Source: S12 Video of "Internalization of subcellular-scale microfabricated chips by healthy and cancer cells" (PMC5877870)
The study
The authors make silicon-based test tags (two spiral aluminium coil layers encased in silicon oxide, about 1.5 µm thick, four lateral sizes), add them to cultured mouse melanoma, human breast cancer, human colon cancer and normal human skin fibroblast cells, and follow how cells and tags interact and how the cells fare. The tags are not functional sensors and no lipofection or surface functionalization is used.

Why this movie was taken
It is one of the normal-cell examples, for comparison with the cancer lines. Cells are human skin fibroblasts (HS895.SK) in a glass-bottomed chamber at 37°C, 5% CO2, with roughly one tag added per five cells. Single-panel bright-field time-lapse; no fluorescent marker, so grey levels show only optical contrast. The tag of interest is 9 µm × 21 µm; tags are the flat objects with concentric coil lines, and look like a thin bar when seen edge-on. Frame interval, total duration and scale bar are not given; the tag's size is the only scale.

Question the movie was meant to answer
How do a normal fibroblast and a tag of this size behave relative to each other over time, in position, cell shape and movement?

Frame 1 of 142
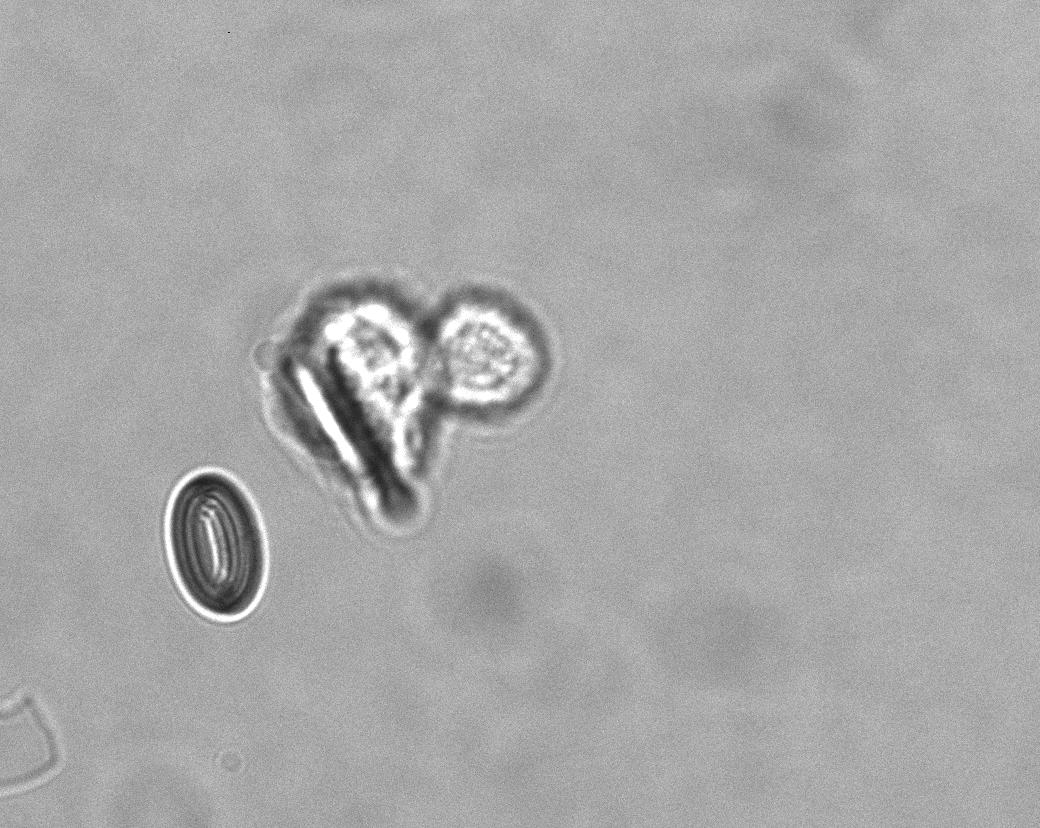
These human skin fibroblasts are adherent, migratory connective-tissue cells. In culture, fibroblasts normally grip the substrate through integrins, push out actin-driven lamellipodia, then flatten and elongate as actomyosin tension builds. The experiment adds an inert, rigid, uncoated tag, longer than a rounded cell is wide, and asks whether the cell ignores it, adheres to it, carries it or engulfs it. Fibroblasts are not professional phagocytes, so engulfing something this large would demand much membrane and cytoskeletal remodelling.

At the start, the cells have barely spread. Two touching cells are still compact, with the thick, refractile bodies typical of recently seeded or detached fibroblasts, although rounding alone cannot exclude stress. One cell is already engaged with a tag that stands edge-on along its flank as a straight bar. Its body tapers along the bar, and a thin margin, probably a membrane sheet, extends beyond the tag's far side, with a small bleb-like bulge at one end. The cell may therefore be wrapping the tag or simply spreading along it; a single bright-field plane cannot show whether membrane encloses it. The neighbouring cell, smaller and about 14 µm across, has no visible tag. A second tag lies nearly face-on, its coils visible, just clear of the cells, giving a cell-free reference for passive drift. It is shorter, about 15 to 16 µm long, so it is probably of a smaller class than the 21 µm tag and not an equal comparison.

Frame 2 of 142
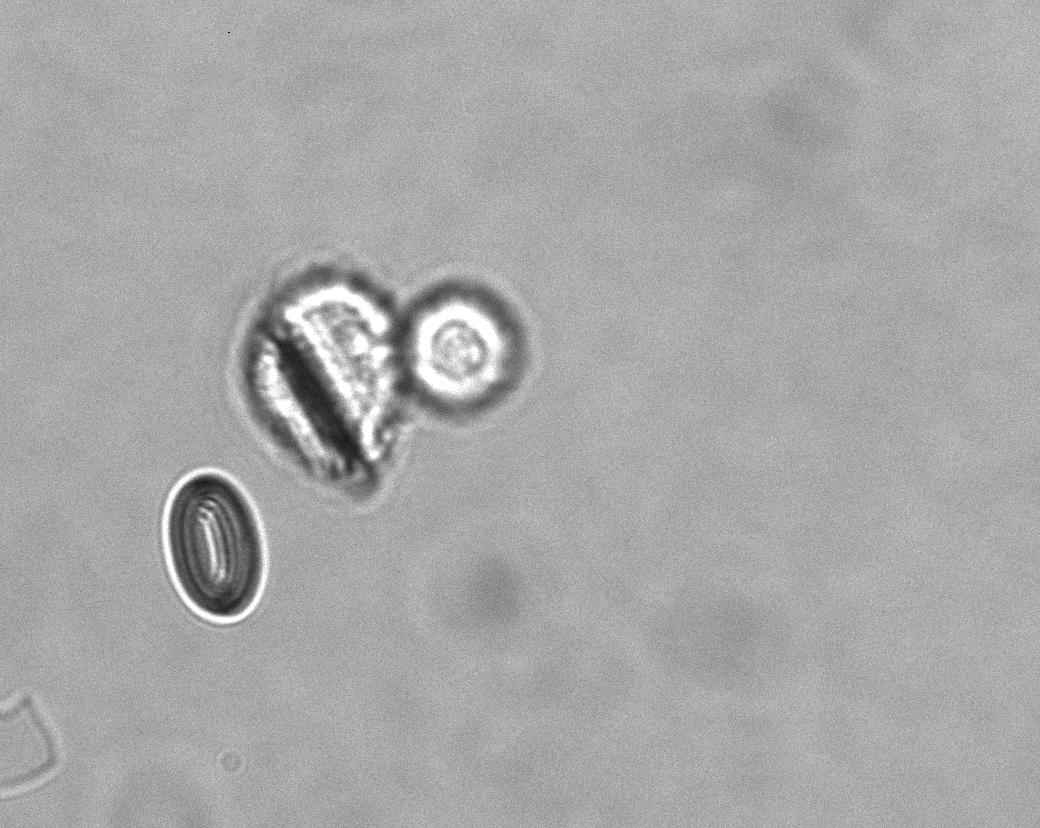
The tag-bearing fibroblast now has substantial cytoplasm on both sides of the tag. What was a thin margin on the far flank has become a thick, granular lobe, and the small bleb has gone. The tag runs across the cell as a dark bar, with a short tip of material still projecting past one end. Cortical actomyosin probably drew the sheet inward while cytoplasm flowed around the rigid plate. This favours wrapping over simple contact along one side, but full enclosure and deep indentation still look alike here.

The tag travels with the cell by a few micrometres, and the touching neighbour shifts in a similar direction. The free tag hardly moves, so this is not stage drift. The neighbour also becomes rounder and more refractile, so neither cell is spreading yet. Cortical contraction and weak substrate adhesion would explain both the rounding and the joint shift, though a small change in cell height could add to the contrast. Directed migration is not shown.

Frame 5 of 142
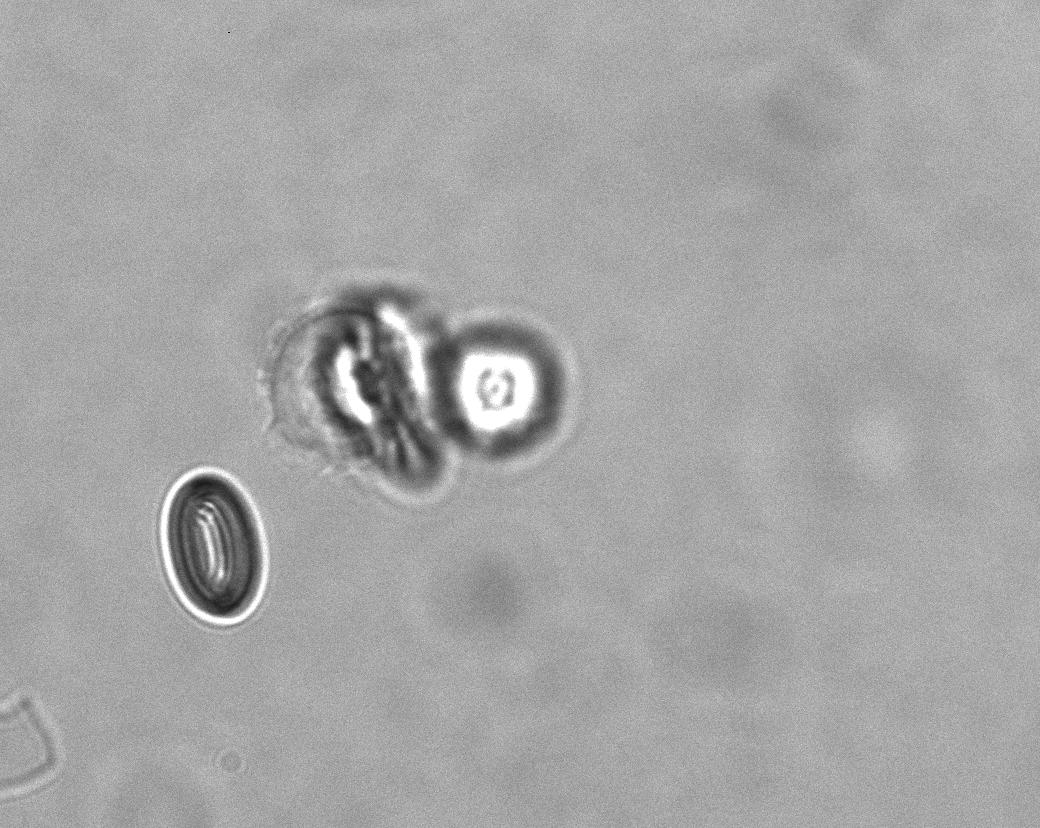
The tag-bearing fibroblast appears to gain its first footing on the glass while the tag turns within or against it. The tag first stays edge-on as a clean bar. Fine parallel lines then appear along the flank, fitting a plate tilting to expose its coils, and finally the bar is lost among cell contours. No tag is released, so the cell probably still holds it, but its pose and any enclosure are unresolved. Cortical tension, or the rigid plate toppling as its support changes, could drive the tilt.

Last, a thin, granular sheet with tiny spikes appears on the side away from the neighbour, suggesting substrate attachment and early spreading. It lies mostly within the cell's earlier footprint as the body shifts away, so it may be lamella exposed by withdrawal, with retraction fibres, rather than new protrusion. The touching neighbour moves several micrometres the same way but remains round and increasingly refractile, while the free tag stays still. Spreading has begun unevenly, and the tag does not visibly prevent it.

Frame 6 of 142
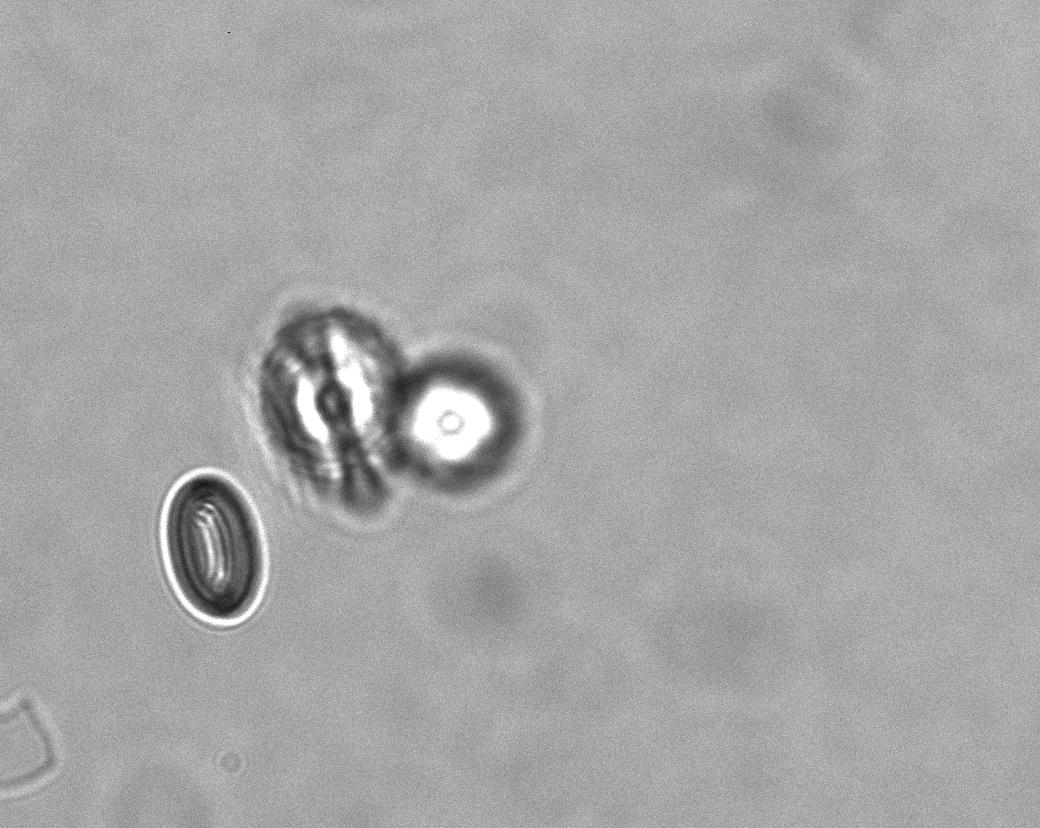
The tag-bearing fibroblast reverses direction. Its thick body moves roughly 6 µm back over the ground its thin sheet held, and its outer edge stops close to where the sheet's edge had been. Probably the sheet's adhesions to the glass held while actomyosin pulled the body back toward them, though a rolling, loosely attached cell could look similar. The sheet is now hidden under the body or withdrawn, leaving faint streaks along that margin that may be retraction fibres; this frame cannot show whether the foothold persists beneath.

The tag is carried along. A dark axial band between two bright lobes ends in a lined, protruding tip, which fits a plate again close to edge-on with cytoplasm on both sides. Enclosure remains unproven. The neighbour follows by a similar distance, still rounded and refractile, suggesting adhesion between the cells and little hold of its own on the glass. The free tag stays put, ruling out stage drift.

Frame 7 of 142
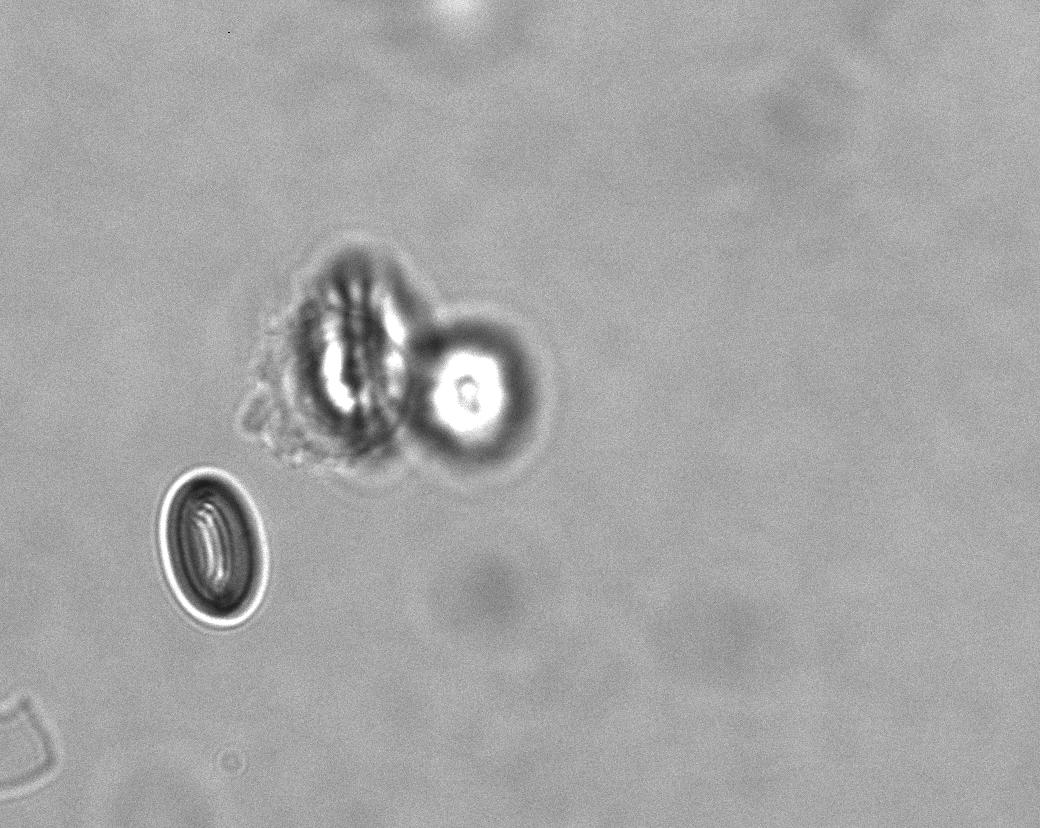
The tag-bearing fibroblast swings its thick body roughly 6 µm away from its thin sheet, which is exposed again on the side away from the neighbour. The granular, ragged sheet mostly occupies ground the body covered a frame ago, with one small lobe reaching slightly beyond it. The sheet probably stayed attached beneath the body throughout, so this foothold may be sustained. Integrin adhesions could anchor it while cortical actomyosin rocks the poorly attached body back and forth, although rapid withdrawal and regrowth cannot be excluded.

The tag appears to move with the body. Its parallel lines now run along the cell's long axis toward a tapered upper pole, while the tip that projected from the opposite pole is gone. The plate has probably shifted or tilted with the cell, still near edge-on; enclosure remains unresolved. The neighbour follows by about 4 µm, round and still in contact, while the free tag stays put.

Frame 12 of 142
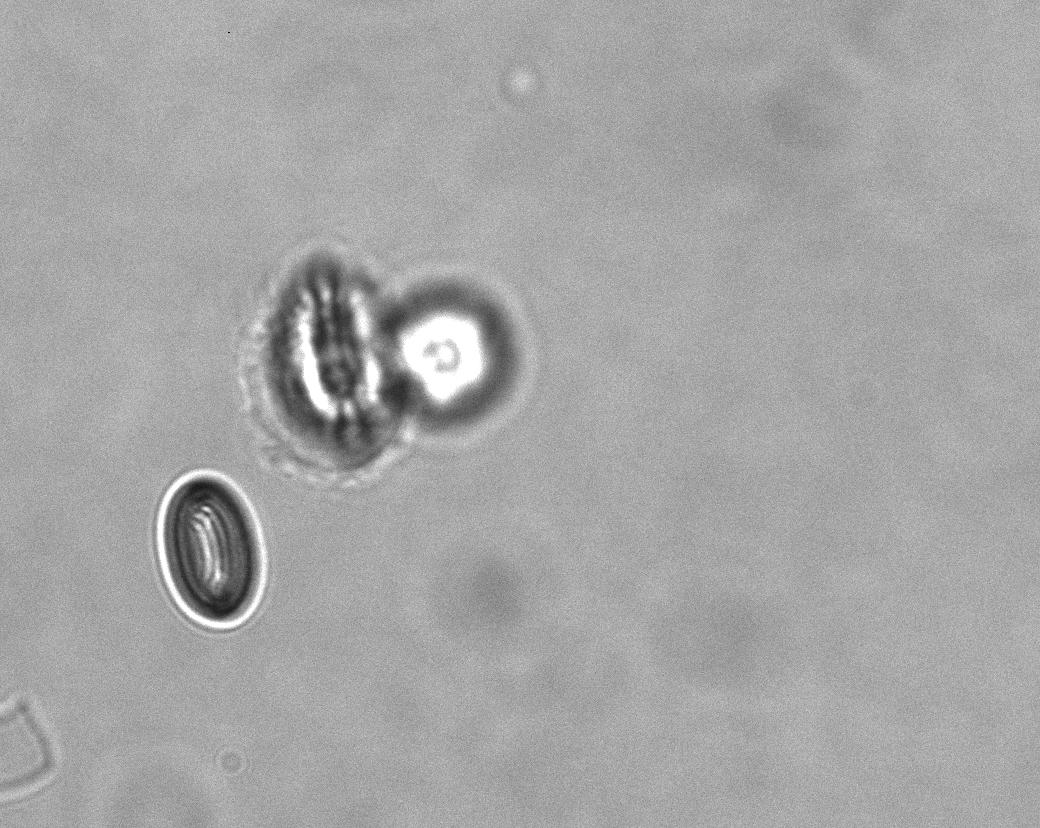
The tag-bearing fibroblast passes through a burst of blebbing and settles on a more continuous foothold. Small rounded bulges first break out around its margin and roughen its flanks, then disappear within a few frames. Pressure from a contracting cortex probably drove them, with actin then rebuilding beneath the membrane; blebs alone do not indicate damage. A thin, finely ruffled sheet then skirts both the side away from the neighbour and the lower pole. Its outer limit stays near the earlier boundary while the body shifts, supporting stable adhesion to the glass, with little net spreading.

The tag stays lengthwise in the cell, its parallel lines tilting and straightening with the body. Cell outline now extends past both its ends and flanks, which strengthens the case for wrapping, although a cell lying over or under the plate could look similar. The round neighbour swings about 9 µm around their contact, as expected if it is tethered mainly to its partner and barely attached to the glass.

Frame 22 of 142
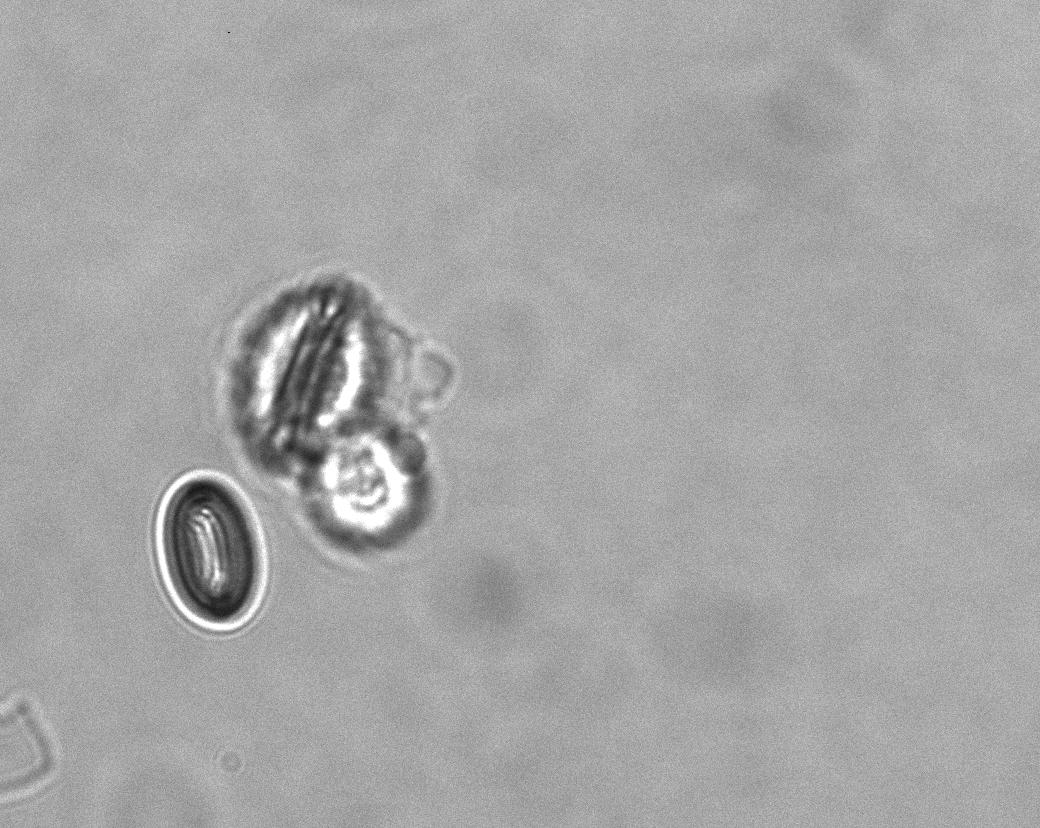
The tag-bearing fibroblast is still rocking and blebbing rather than spreading, and the tag turns with it. Clear, rounded bulges come and go along the sheet, so blebbing recurs and was not the brief burst I described. Cortical pressure and patchy membrane attachment probably drive it. The body finally swings about 7 µm back over the sheet's ground. A thin margin tipped by a bulge then shows on the opposite flank, mostly where the body had been but reaching slightly past it, so exposure and some new protrusion may both contribute.

The tag's lines rotate roughly 30° with the cell's long axis, with cytoplasm still on both sides: a stable association, though not proof of enclosure. The neighbour turns the same way but further, about 60° around its partner to the lower pole, so the pair rotates and their contact also slides. It stays round, but its granular interior becomes clearer and a small bulge appears, perhaps because it is settling toward the glass. The free tag remains still.

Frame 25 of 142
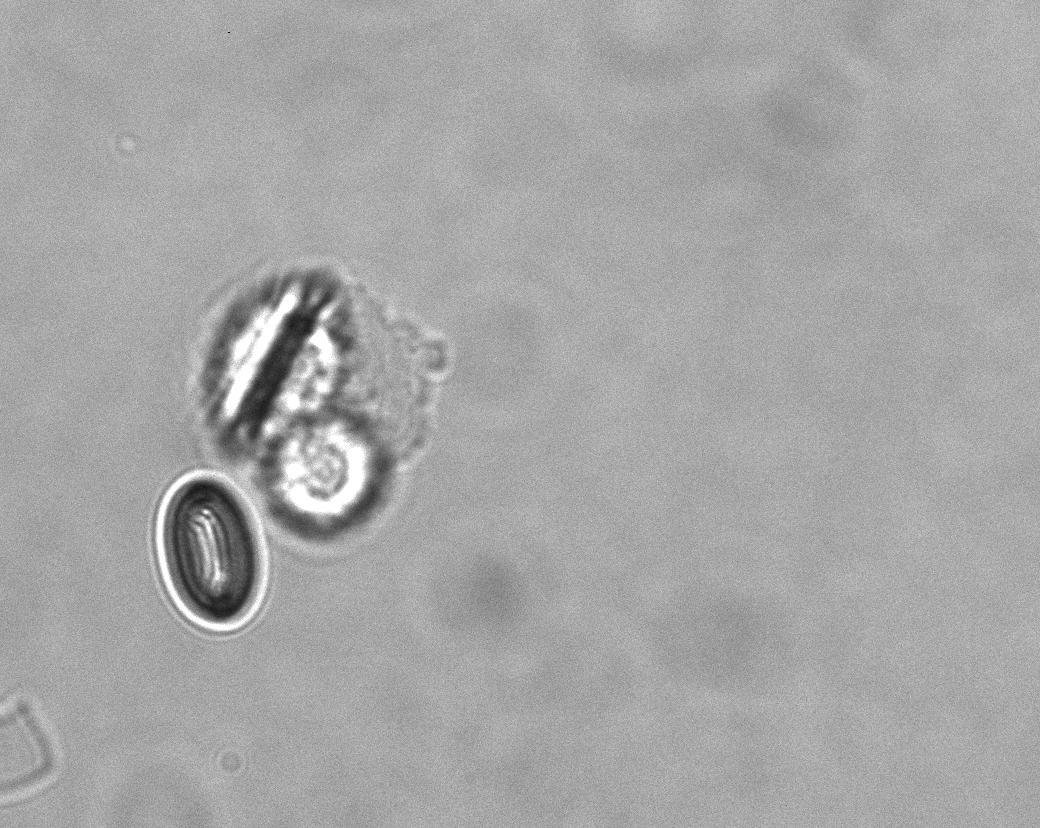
The tag-bearing fibroblast is still rocking, but it now has a broader foothold on the flank where only a thin margin showed before. Its body first swings toward the free tag, then reverses and ends about 5 µm away from this flank, uncovering a granular, lacy sheet. The sheet's outer limit barely advances, so it was probably attached beneath the body and exposed by the shift, with some filling-in between blebs. Two blebs along it shrink away and a smaller one remains, consistent with actin cortex rebuilding under detached membrane.

The tag stays with the cell, rotating roughly 10° and tilting until its coil lines merge into one dark bar, closer to edge-on. Cytoplasm still lies on both sides, so it is firmly associated, though enclosure remains unproven.

The neighbour follows by about 6 µm, still round, and loses its small bulge. Its sliding around the partner has largely stopped, and settling toward the glass now looks less likely. The free tag stays still.

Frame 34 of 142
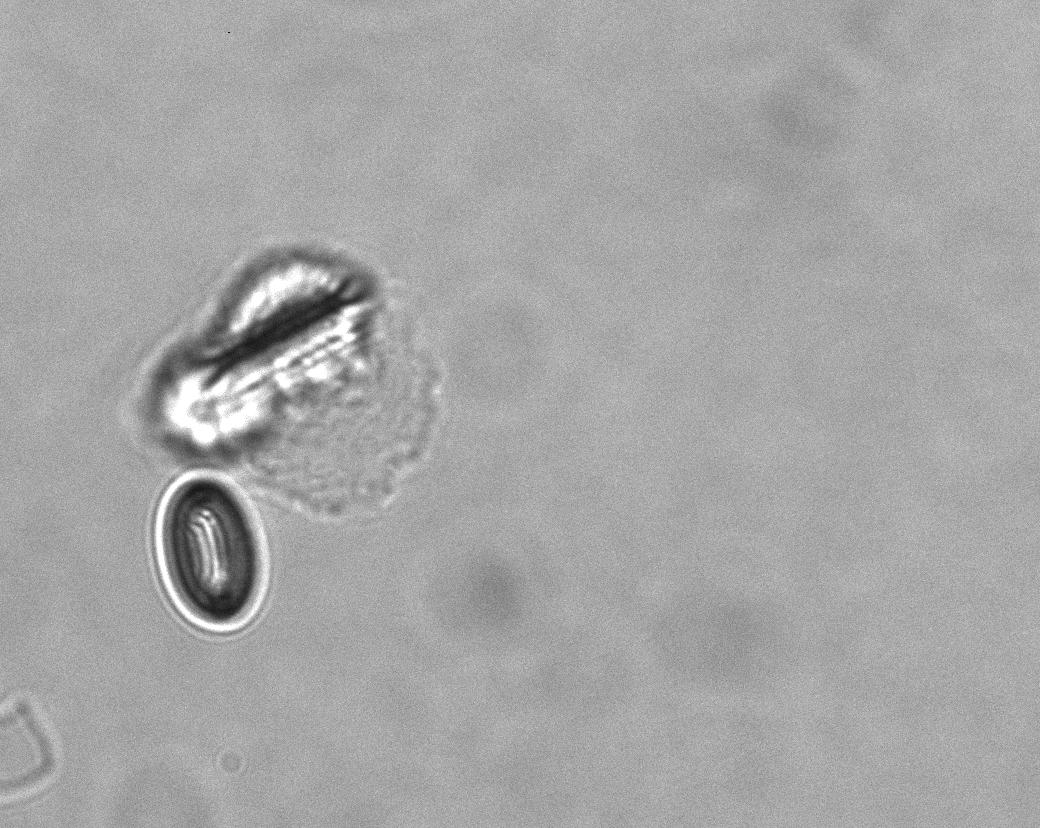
The tag-bearing fibroblast now shows its broadest foothold so far. After more rocking that mostly hides the sheet, the thick bodies swing off it toward the free tag, quickest in the last few frames, and leave a continuous, finely textured fan without prominent blebs. Its outer limit on the far side barely advances, and the newly visible lower part lies mostly where the neighbour sat. Much of the fan was therefore probably already attached beneath both bodies, with actin-driven spreading perhaps filling the gaps.

The tag stays with the cell, turning about 30° and remaining near edge-on, with cytoplasm on both flanks. Its firm association continues without preventing attachment, but enclosure is still unproven.

The rounded neighbour resumes sliding in the same direction, briefly reaching the motionless free tag without displacing it. It then loses its round outline and blends into the tag-bearing body. Overlap or flattening against its partner could explain this, but calling it a separate cell is now less secure: it may be a lobe of the same cell.

